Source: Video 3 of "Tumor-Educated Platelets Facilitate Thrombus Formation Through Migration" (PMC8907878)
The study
The authors isolate platelets and plasma from C57BL/6 mice, either wild-type or carrying subcutaneous B16-F10 melanoma, and film the platelets on glass coverslips in ibidi sticky slides to compare their behaviour. Platelets are filmed in Tyrode's buffer or in plasma, in matched and swapped combinations.

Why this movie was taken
It is the combination of wild-type platelets (WTP) in plasma from wild-type mice (WTPL). In the buffer assay the mix contained ADP, U46619, casein, fibrinogen and calcium; the paper does not say whether the plasma assay was identical. Single greyscale panel; no fluorescent marker is described. Coloured lines are tracks drawn in analysis, one colour per tracked platelet, not a reporter. The printed clock runs from 00:00:00 to 00:03:00 over 181 frames, about 1 s per frame if read as h:min:s; the paper does not state the interval. No scale bar is visible in the first or last frame.

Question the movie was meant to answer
How do wild-type platelets behave on the substrate in wild-type plasma, and do they change shape or position?

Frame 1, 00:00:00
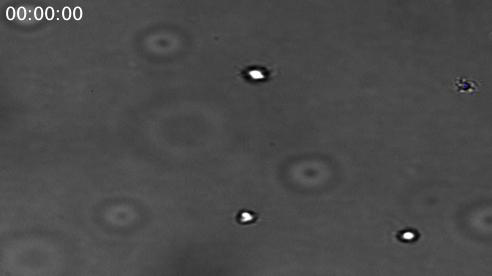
Platelets are small anucleate cell fragments built to find and seal damaged vessel walls. At rest, a microtubule coil keeps them discoid. In other work, ADP and thromboxane receptors (U46619 mimics thromboxane) raise calcium and switch integrin αIIbβ3 to its high-affinity state. The integrin then grips fibrinogen, while actin drives filopodia and lamellipodia that flatten the cell. Attached platelets can also migrate by pulling on their ligand with actomyosin (PMC7666582). Plasma supplies fibrinogen, but also albumin and other proteins that compete for the glass, so it may either support or limit adhesion. This wild-type pairing is the baseline against which tumour-conditioned platelets and plasma are compared; whether agonists were added here is not stated.

At time zero only four platelets lie near the glass, and they already differ. Three are compact, with bright, refractile centres within dark rims, as expected of thick cells; one has a notched outline, which could be early shape change, a tilted disc or two touching platelets. The fourth, at the right edge and already bearing a track mark, is granular, ragged and without a bright core, so it may be thinner and in contact with the glass from the start, though a single frame cannot show whether it is attached. None shows a clear lamella. The diffuse rings are probably platelets still suspended out of focus, so settling seems incomplete.

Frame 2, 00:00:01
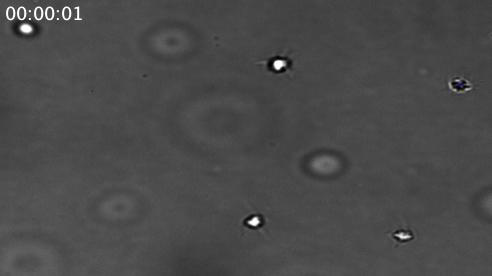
The platelets nearest the glass carry fine processes: hair-like projections, probably actin-bundled filopodia, now radiate from three of them, where only faint hints showed a second ago. In other work, platelets extend filopodia within seconds of nearing a surface, while still moving over it (PMC7281675). One frame cannot separate such growth from a tilt that brings existing processes into focus. Their centres stay refractile and none shows a broad lamella, so the cell bodies remain largely thick. The lower-right platelet has become dimmer and more irregular, perhaps from early flattening or a tilt. The notched platelet is now one angular body with fine processes, which argues against two touching cells. The tracked platelet stays granular and moves only a fraction of its width.

Other platelets are still arriving. One near the upper left has gone from a diffuse ring to sharp focus, and a central one has a tighter ring, consistent with settling. The uppermost sharp platelet shifted by about a body width, much farther than the other sharp ones, so field drift alone cannot explain it. It is probably loosely held or free and jostled by Brownian motion, though a local current or crawling cannot be excluded from one step.

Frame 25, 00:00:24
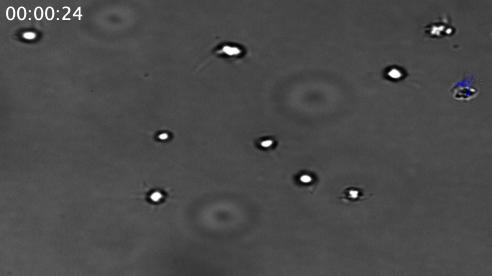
More wild-type platelets have reached the glass, but arrival is outpacing stable adhesion: sharply focused cells rise from five to about ten while diffuse, suspended ones become fewer. The tracked platelet is the clearest candidate for attachment. It keeps its place within about a body width while its ragged margin changes, and its tangled track shows local jitter rather than sustained crawling.

The untracked platelets near the glass keep shifting, typically by about half a body width per frame and without a shared direction. This favours Brownian wandering with weak or no tethering over a uniform flow, although local currents remain possible. Filopodia-like processes therefore do not guarantee firm integrin anchorage.

A lower platelet shows this best. It sprouts long radiating processes by about 10 s and stays within about a body width until 16 s, alternating between a thin, spiny body and a dark centre with a pale rim. By 17–18 s a compact, bright body lies there instead, and the thin body at 20 s is again bright-cored soon after. Probably a filopodial hold of several seconds slipped or the body lifted; tilt or focus could explain some of the change as well as reversible spreading. The upper-right body is now lobed, perhaps one activated platelet or two in contact. No platelet shows a lasting broad lamella.

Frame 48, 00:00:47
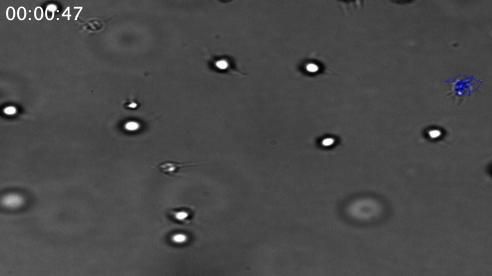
The tracked platelet remains the only one that clearly holds its ground, and it now looks flatter: fine filopodia radiate around a low-contrast body with no bright core. Between 30 and 32 s it swings from one side of its site to the other, over about a body width, showing a bright core at the far end, then returns. That suggests a flexible tether, perhaps a few integrin contacts, rather than crawling. Its tangled track has gained little net distance.

The other platelets still wander and exchange with the suspension. The number of sharp cells stays near nine or ten through most of this interval, although individual ones blur, as a close pair does at 32 s, while new ones come into view. Settling is therefore slow and partly reversible. Two platelets come close at 42–43 s, but a similar pair is separate at 47 s, giving no evidence of a stable aggregate.

At 47 s a central-left platelet is thin with a long process, and another near the upper left looks similarly flat. They may be contacting glass and spreading, but tilt or focus could look the same, so persistence is the test. Neither shows a broad lamella.

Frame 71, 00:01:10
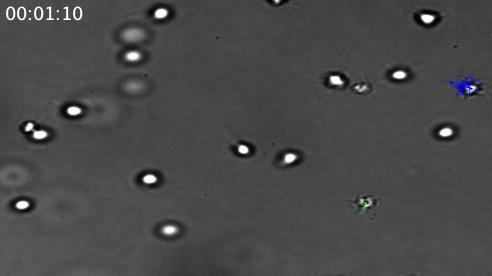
A second wild-type platelet may be making its first hold on the glass. Near the lower right, a platelet with a bright core wanders in from the left until about 58 s, then lingers within roughly a cell width from 01:02. It becomes ragged, then a low-contrast body with radiating filopodia, and is now tracked. Its shape change while it lingers fits first integrin contacts resisting Brownian motion, but its steps are still large enough that it is not yet anchored.

The first tracked platelet keeps its site but is not spreading steadily: its bright core reappears at 50–52 s and again at 01:08–01:10. The core sits on the left of its track at 01:08 and on the right a second later, so the body probably swings or lifts around a small contact patch rather than tilting always toward one side. Its flatter look at 47 s was not lasting.

The two thin platelets flagged at 47 s fail the persistence test. About 17 platelets are now near focus, up from roughly a dozen, yet most still roam. Pairs that meet at 55 s and 01:06 separate, so the new contact at left is not yet evidence of aggregation.

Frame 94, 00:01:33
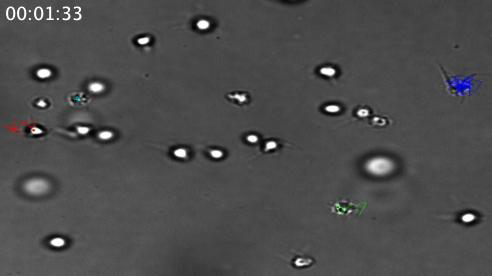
Wild-type platelets are now being captured one by one, though the grip varies. The lower-right platelet first shifted by about one body width between 01:10 and 01:14, then held its new site for some 19 s within less than half a body width, staying low-contrast and fringed with filopodia. It has passed the persistence test. A single step followed by a standstill suggests that its initial contacts slipped and new ones held, rather than sustained crawling.

Two more platelets are held at left. The outer one, near the edge of the field, is tracked from 01:11; it swings back and forth by a body width or a little more, and its bright core returns at 01:25 and 01:32, fitting a loose tether. Beside it, a thin, granular platelet drifts in, settles by about 01:22 and has barely moved since, so its attachment looks tighter over these 11 s. The first tracked platelet also still rocks, its core reappearing at 01:25.

About 23 platelets are near focus, up from 17, but most roam, and the left pair from 01:10 did not last as a clear aggregate. Attachment has produced filopodia and some flattening, but no broad lamella.

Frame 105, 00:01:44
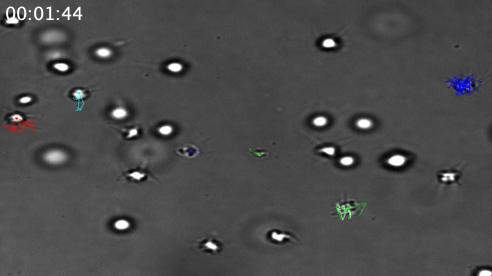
Wild-type platelets continue to gain glass contacts, but these remain flexible. The granular platelet at left, which had barely moved for several seconds, shifts by about half a body width by 01:35, stays there as a low-contrast body with a pale rim until about 01:43, then swings back past its first site and regains a bright, compact core. A few filopodial contacts probably hold it while the body rocks or lifts; that pale rim was therefore not lasting spreading.

The lower-right platelet strays by about half a body width at 01:39, recovers, and strays again at 01:42, still flat and filopodial, so even the best hold has slack. The first tracked platelet keeps its site.

A small central platelet has stayed within about a body width since 01:36 and is now tracked, probably a new capture. For most of this time it is a dark-centred disc with a pale rim, and only now is it a thin sliver. Its tracked neighbour has drifted roughly two body widths since 01:38, so its grip is less certain. About 25 platelets are near focus, little changed. Contacts at 01:38–01:42 part again, giving no evidence of stable aggregation.

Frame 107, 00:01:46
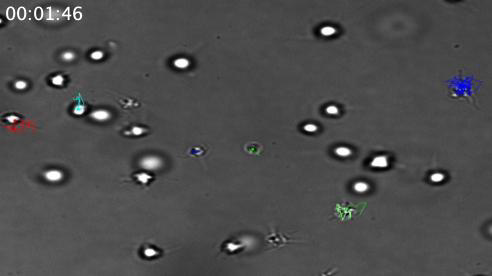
The wild-type platelets show no clear new capture over these two seconds; the few holding on mainly rock on their contacts. The looser tracked platelet beside the left attachment swings about a body width back along its existing path, its core still bright and compact. This is the excursion expected of a thick body on a flexible tether, not crawling. The left platelet likewise keeps its bright core, while the upper-right and lower-right platelets hold their sites with filopodia and little core.

The small central platelet changes from a thin sliver to a rounded, pale-rimmed outline after moving less than a body width. A tethered disc turning from edge-on to face-on would explain this so quickly; early flattening is possible if the rim lasts.

Two more platelets suddenly look thin and spiny, one with long processes near the lower centre. Both need to persist before I call them attached. A compact and a spiny platelet touch briefly, but no stable aggregate is evident.

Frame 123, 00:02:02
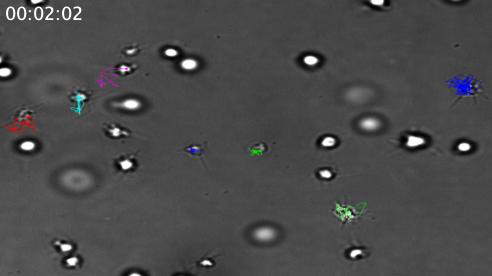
One more wild-type platelet has probably been captured, and the two left attachments now show less of their thick bodies. Both had bright cores at the start; the inner one is pale and filopodial by 01:48 and the outer one by 01:51, and they largely stay so for over ten seconds. Extra integrin contacts may be limiting how far they lift, although part of a core is returning in the inner one.

The thin, spiny platelet beside them is the new capture, but it roams about two body widths and rounds up again by 01:57, so its grip is loose. Fine processes from the inner attachment extend toward it; a link is possible but unproven. The spiny platelet near the lower centre does not persist.

The two small central platelets keep their sites, but their rounded rims come and go: mostly absent at 01:53–01:57, back at 01:58 and 02:01. The outer left platelet turns pale-rimmed at those same two moments, when specks on the glass also lose contrast, so a brief focus change explains the rims better than spreading. A compact platelet touches the lower-right attachment, then leaves by 01:57, giving no evidence of stable aggregation. No broad lamella forms.

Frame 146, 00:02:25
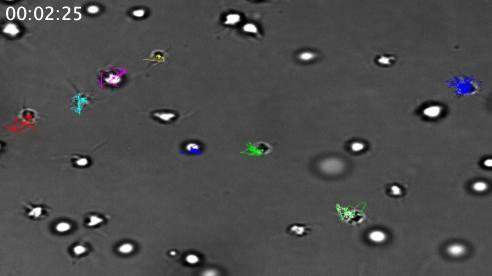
Capture by the glass continues slowly: a wild-type platelet at upper left settles by about 02:10 and stays within roughly a body width for 15 seconds. Eight platelets are now tracked, while about two dozen others near focus still roam.

Several attached platelets, including the far-left, inner left and lower-right, show a pale rim around a dark centre at 02:11–02:14, and some do so again now. The rims brighten together, most strongly while specks on the glass lose contrast, so a small focus shift explains them better than simultaneous flattening. The larger central attachment looks similar, but has swung about a body width along its track. None forms a broad lamella.

Attachment still does not mean steady flattening. The smaller central platelet shows a bright core at 02:10 and again at 02:24–02:25, fitting a body that rocks or lifts on its contacts. Compact platelets visit without staying: one touches the inner left attachments at 02:14 but leaves by 02:17, and another overlies the inner left platelet at 02:23–02:24 and is gone from it by 02:25. The loosely held platelet at left looks thick now, perhaps because the same visitor overlies it. Aggregation remains unsupported.

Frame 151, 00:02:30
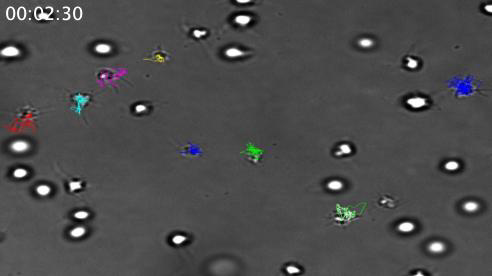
Attached wild-type platelets keep their sites but do not progress to stable spreading. The pale rims around the far-left, upper-left and lower-right platelets fade almost together by 02:27, leaving granular, filopodial bodies. Such synchrony again favours a small focus shift over separate shape changes.

The thick appearance of the loosely held left platelet came from a visitor: a compact platelet separates from it at 02:26, and a low-contrast body remains beneath. Their parting argues against stable aggregation, as does the departure of a compact platelet that lingered beside the lower-right attachment.

The smaller central platelet loses its bright core by 02:29 and now lies flat, while the larger swings by about a body width, both consistent with rocking on flexible contacts. Beside the lower-right attachment, an arriving platelet turns thin and granular at 02:29–02:30, staying within about a body width. It may be making first glass contacts, but a similar thin body at left became thick again within a second.

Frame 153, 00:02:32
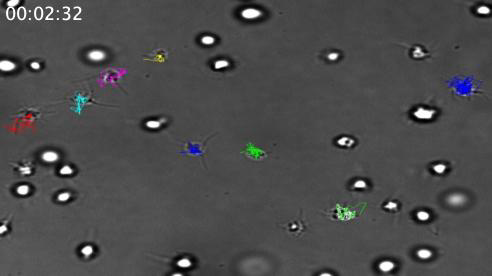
The attached wild-type platelets keep their sites, but their filopodia look mobile rather than pinned along the glass. The inner left platelet's long processes turn in the same direction over two seconds, one swinging from roughly downward to sideways. If these are the same processes, the body is probably swivelling on a small contact patch. The smaller central platelet shows several long processes within one second, probably existing filopodia tilting into focus, because actin growth would rarely be that fast unless the true interval is longer.

The arriving platelet beside the lower-right attachment regains a bright core by 02:31, so its thinness was not stable contact; yet it stays within about a body width, and a loose tether remains possible. A spiny platelet near the lower centre moves about two body widths as it turns thin, and another looks granular at far left. Neither has yet shown attachment, and no lamella forms.

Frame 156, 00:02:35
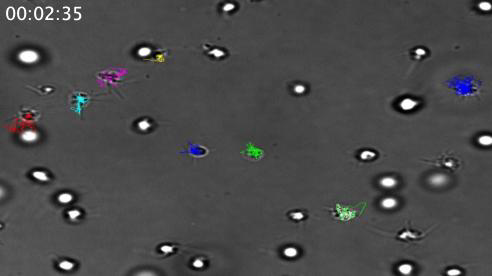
The wild-type platelets already on the glass keep their sites, while two others now look loosely tethered. The spiny platelet near the lower centre stays thin within about a body width through 02:34, then shifts slightly and regains a bright core. One at upper right, above the tracked attachment, also stays within a body width, turning thin at 02:34 and thick again at 02:35. A few filopodial contacts could hold such bodies while thermal motion tilts or lifts them, but three seconds cannot exclude chance lingering.

The smaller central platelet goes from spiny to bright-cored to pale-rimmed as its body swings about a body width, too reversibly for spreading. The inner left platelet's long processes keep similar directions from 02:33 to 02:34, so its swivel is not continuous.

The granular platelet at far left thickens by 02:33, arguing against attachment. Below the lower-right attachment, a spiny platelet lingers from 02:33, but whether it is the earlier arrival is unclear. New close approaches are too brief to show aggregation.

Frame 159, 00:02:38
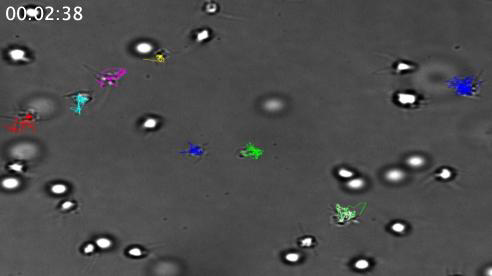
The wild-type platelets that are only loosely tethered mostly let go over these three seconds, while the established attachments keep their sites. A thin, spiny platelet near the left attachments seems to show the reverse of capture: it becomes compact and bright at 02:36, then a diffuse disc by 02:37, probably lifting back into suspension.

The two candidates I flagged at lower centre and upper right also weaken: the first cannot be followed in place past 02:36, and the second has drifted more than a body width. The spiny platelet below the lower-right attachment turns thick by 02:36. Another at right stays within about a body width, flicking between thin and bright, so a tether remains possible.

Several tracked platelets show pale rims at 02:36 that fade together by 02:37–02:38, again favouring focus over spreading. The inner left platelet's visible processes keep changing direction, fitting a body swivelling on few contacts. A lower-left pair stays close for a second, too briefly to show aggregation.

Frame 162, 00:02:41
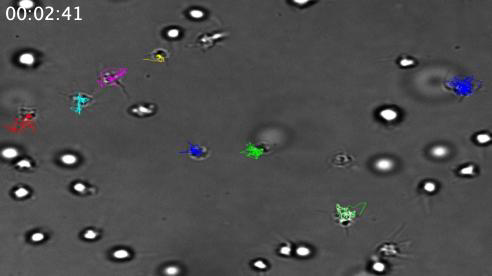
The wild-type platelets near the glass continue to make tentative contacts, while the tracked ones keep their sites. The best new candidate lies above the lower-right attachment: it loses its bright core and stays within about a body width from 02:39 to 02:41, ending as a granular, low-contrast body. That could be first filopodial contact, though two seconds is short. Below and to the right, another turns thin and very spiny only at 02:41, after shifting about a body width, so its grip is untested.

The loosely held platelet beside the inner left attachment carries long processes too. They point nearly straight down at 02:39, and one points obliquely down and away from its inner neighbour in both of the last two views. Swivelling on a small contact patch therefore seems shared by these two cells. The smaller central platelet shows a pale rim that moves off to one side, fitting rocking rather than spreading.

The platelet at right I flagged as possibly tethered cannot be followed in place. The lower-left pair separates, but two platelets near the lower centre stay within about a body width of each other throughout as they shift together. They may share a weak link, though chance or fluid coupling remains possible.

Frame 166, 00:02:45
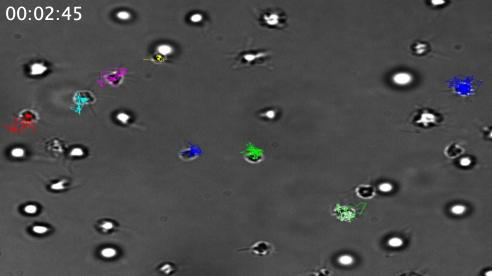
The tracked wild-type platelets keep their sites while recent tentative contacts fail. The candidate above the lower-right attachment drifts about two body widths and is only now pale-rimmed beside a compact neighbour, so its brief stillness was not a firm hold. The very spiny platelet below it appears thick again by 02:43.

Both central attachments swing to another side of their tracks, consistent with bodies pivoting on a few flexible contacts. At 02:44–02:45 several tracked platelets show pale rims together, and by 02:45 so do untracked ones that looked thicker a second earlier. Specks on the glass blur at the same time, so this is mainly a shared focus change, perhaps with disc tilt, and not actin-driven spreading; no broad lamella forms.

A visitor meets or nearly meets the long process of the loosely held left platelet at 02:42, lingers beside the left attachments, then moves off. The lower-centre pair separates at 02:42, arguing against the weak link I suggested. A compact platelet now overlaps the upper-left attachment, but that is too recent to show aggregation.

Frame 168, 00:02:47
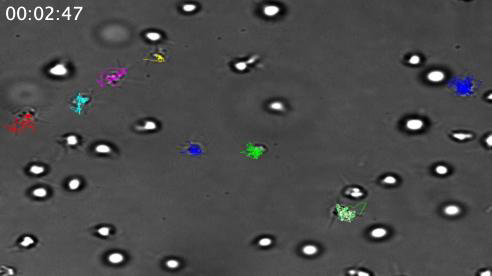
The tracked wild-type platelets stay on their contacts while the untracked ones around them continue to tumble, without a convincing new capture. The pale rims of the left and upper-left attachments persist for about a second, then fade together by 02:47 as many untracked platelets look compact and bright. This again fits a focus change better than simultaneous loss of spreading. The larger central platelet swings from the lower to the upper-right side of its track, consistent with a flexible tether.

The compact visitor overlapping the upper-left attachment separates by 02:47, so that contact was not stable aggregation. A rimmed platelet at right thins and then becomes spindle-shaped, probably a disc turning edge-on.

Two thin bodies, at lower centre and above the lower-right attachment, stay within about a body width but regain bright cores. The second could be weakly tethered to the glass or to its tracked neighbour, though chance lingering is equally possible. No broad lamella forms.

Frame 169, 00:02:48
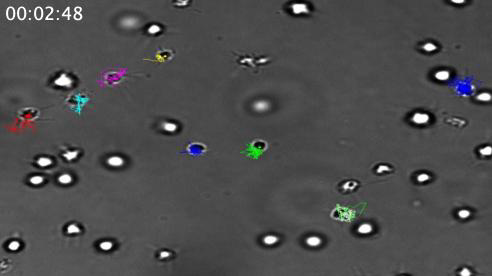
The tracked wild-type platelets keep their sites, with no clear new capture in this one second. Pale rims return together around the far-left, upper-left, both central and lower-right attachments. That synchrony again favours a focus shift over spreading.

The thin body above the lower-right attachment remains the best candidate for a weak hold. It moves less than a body width, and its split bright core gives way to a mottled body with a small dark centre. A fine line beside it, pointing toward a neighbour, may be a long filopodium coming into focus, but its owner is uncertain. The spindle-shaped platelet at right becomes faint and granular after shifting about a body width, more likely a tumbling disc than one gripping the glass.

Near the top centre, a bright-cored platelet with a side process now looks like two spiny bodies, either a touching pair or one tilted cell. Compact visitors crowd the upper-right and lower-right attachments, too briefly to show aggregation. Another platelet near the centre becomes diffuse, probably lifting back into suspension.

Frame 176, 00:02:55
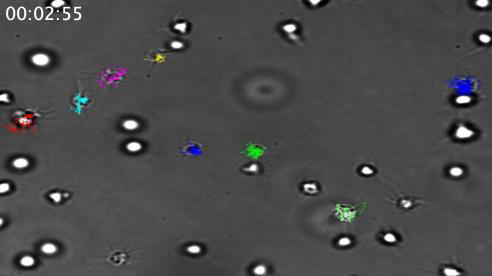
The established wild-type platelets keep their sites, but the less secure ones are still slipping away. The best candidate, above the lower-right attachment, regains its bright core by 02:49 and drifts about two body widths by 02:54, so I no longer count it as a weak hold.

The tracked platelets lose their pale rims together within a second and stay mostly granular and filopodial, again favouring focus over spreading. The inner left platelet's processes turn from obliquely upward to nearly vertical, consistent with swivelling on a few contacts.

A compact visitor probably passes across the larger central attachment from 02:52 and separates by 02:55. Another reaches the far-left attachment only at 02:54–02:55, too recently to show aggregation. The top-centre two-part body probably travels as a unit, suggesting one cell with a protrusion or a linked pair.

At 02:55, two platelets, at lower left and right of the lower-right attachment, look thin with long radiating filopodia. A fine, straight line now runs between the right-hand one and a compact neighbour about two body widths away, probably a long filopodium from one of them; a single view cannot show a lasting link. The attachment of both thin platelets is untested, and no broad lamella forms.

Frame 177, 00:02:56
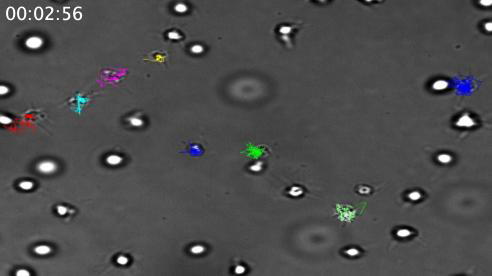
The tracked wild-type platelets keep their sites, while the two thin bodies from 02:55 give no sign of having spread. The lower-left one loses its halo of filopodia and becomes thick and bright, and the likely match right of the lower-right attachment also regains a bright core. Each moves less than about a body width, so weak tethers remain possible, but thinning that reverses within a second fits a tilting or lifting disc better.

The compact visitor appears to leave the far-left attachment, exposing a low-contrast, filopodial body and arguing against stable aggregation. The inner left platelet's processes swing from nearly vertical to oblique, one pointing toward its upper-right neighbour. This again fits swivelling on a small contact patch; a link between the two is unproven.

The larger central attachment shifts toward the right of its track, with a compact neighbour still close below. The top-centre two-part body again moves together, its fainter part now tail-like, which slightly favours one cell with a protrusion.

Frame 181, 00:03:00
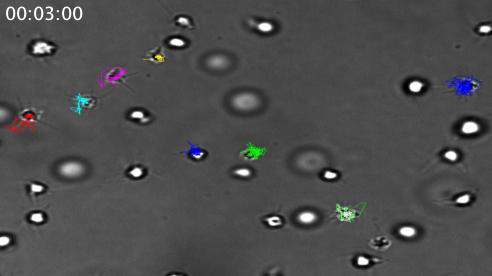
The wild-type platelets end the recording held on flexible contacts, not spreading. All eight tracked cells keep their sites. The larger central one swings from the right to the lower left of its track, the inner left shifts by up to about a body width, and the smaller central one regains a bright core. Rocking on a few integrin contacts explains this better than crawling; thermal motion may drive it, or active tapping of filopodia, which in other work makes attaching platelets approach and retreat every 5–10 s (PMC7281675).

A straight process spans the gap between the inner left platelet and its upper-right neighbour at 02:59, so a filopodial link is more plausible, though still unproven. A thin, spiny platelet near the lower centre regains its core after two seconds and drifts away, another failed capture. A visitor leaves the lower-right attachment, and a newly thin, rimmed body nearby is untested.

Over three minutes in wild-type plasma, then, platelets near focus rise from a handful to more than thirty, but only a minority attach and show filopodia, with little net displacement, no lasting lamella and no stable aggregate evident. Plasma proteins or weak activation may limit spreading; the movie cannot distinguish them.

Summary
Platelets seal damaged vessels by gripping ligands such as fibrinogen through integrin αIIbβ3, while actin drives filopodia and then lamellae. In this movie, wild-type platelets in wild-type plasma reached the glass faster than it held them. At 00:00 four lay near focus, three compact and one already granular; by 01:33 about 23 did, and by the last seconds more than thirty, most still roaming. Capture was slow: the granular platelet held its site throughout, the lower-right one stepped once and then stayed from about 01:14, two more were held at left by 01:22, and eight were tracked by 02:10. Several tentative holds failed within seconds.

Attached platelets were mostly granular, low-contrast and filopodial, but bright cores returned and bodies swung about a body width to 03:00. This fits rocking on a few flexible contacts, driven by Brownian motion or by active filopodial tapping. Pale rims came and went together, and most strongly when specks on the glass lost contrast (02:11, 02:36, 02:45), so they reflect focus more than spreading. Close encounters generally parted, and I saw no lasting lamella or stable aggregate.

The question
The movie answers this partly. Wild-type platelets do change appearance between compact and filopodial forms: the lower-right one arrives compact at 00:58 and is flat and spiny by 01:17. Tilt and focus explain many of the faster changes. None progresses visibly to broad, lasting spreading by 03:00. Untracked platelets move freely, by about half a body width per frame with no shared direction. Tracked ones jitter within tangled paths and gain little net distance, as the tracks at 02:30, 02:45 and 03:00 show; the lower-right platelet's step at 01:10–01:14 is the clearest displacement. Sustained crawling is not evident. In the companion movie of wild-type platelets in buffer, cells do spread into broad, ragged bodies and some tracks show net displacement, so such behaviour would be recognisable here. The missing scale, uncertain interval, unstated agonists and three-minute length prevent firm speeds or a verdict on later spreading or migration.

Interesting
First, attached platelets seem to stall at a filopodial, tethered stage. In other work, an example platelet in plasma on fibrinogen began extending lamellipodia after about 85 s, although many stayed filopodial unless their integrin was further activated (PMC7281675). The first tracked platelet here stays filopodial for all three minutes. Plasma proteins may limit ligand on the glass, or activation may be weak. I am fairly sure of the stall, but unsure of its cause. Longer interference-reflection movies, with fibrinogen-coated glass or added ADP, would test this.

Second, roaming platelets also carry fine processes, as at 02:30 and 02:45, so shape change may not require lasting adhesion. Activation in suspension or during preparation could explain it, but platelets also extend filopodia while still moving over a surface (PMC7281675); my confidence is moderate. Labelling with JON/A and P-selectin antibodies, with and without apyrase or prostaglandin E1, would test it.

Third, the inner left platelet and its upper-right neighbour both bear long processes that change direction, and a straight one spans the gap between them at 02:59. Each may swivel on a small contact patch, with a filopodium linking the two. Swivelling is plausible; the link is speculative. Membrane-labelled TIRF imaging at higher frame rate, with αIIbβ3 blockade, would show whether contacts and any bridge are integrin-dependent.

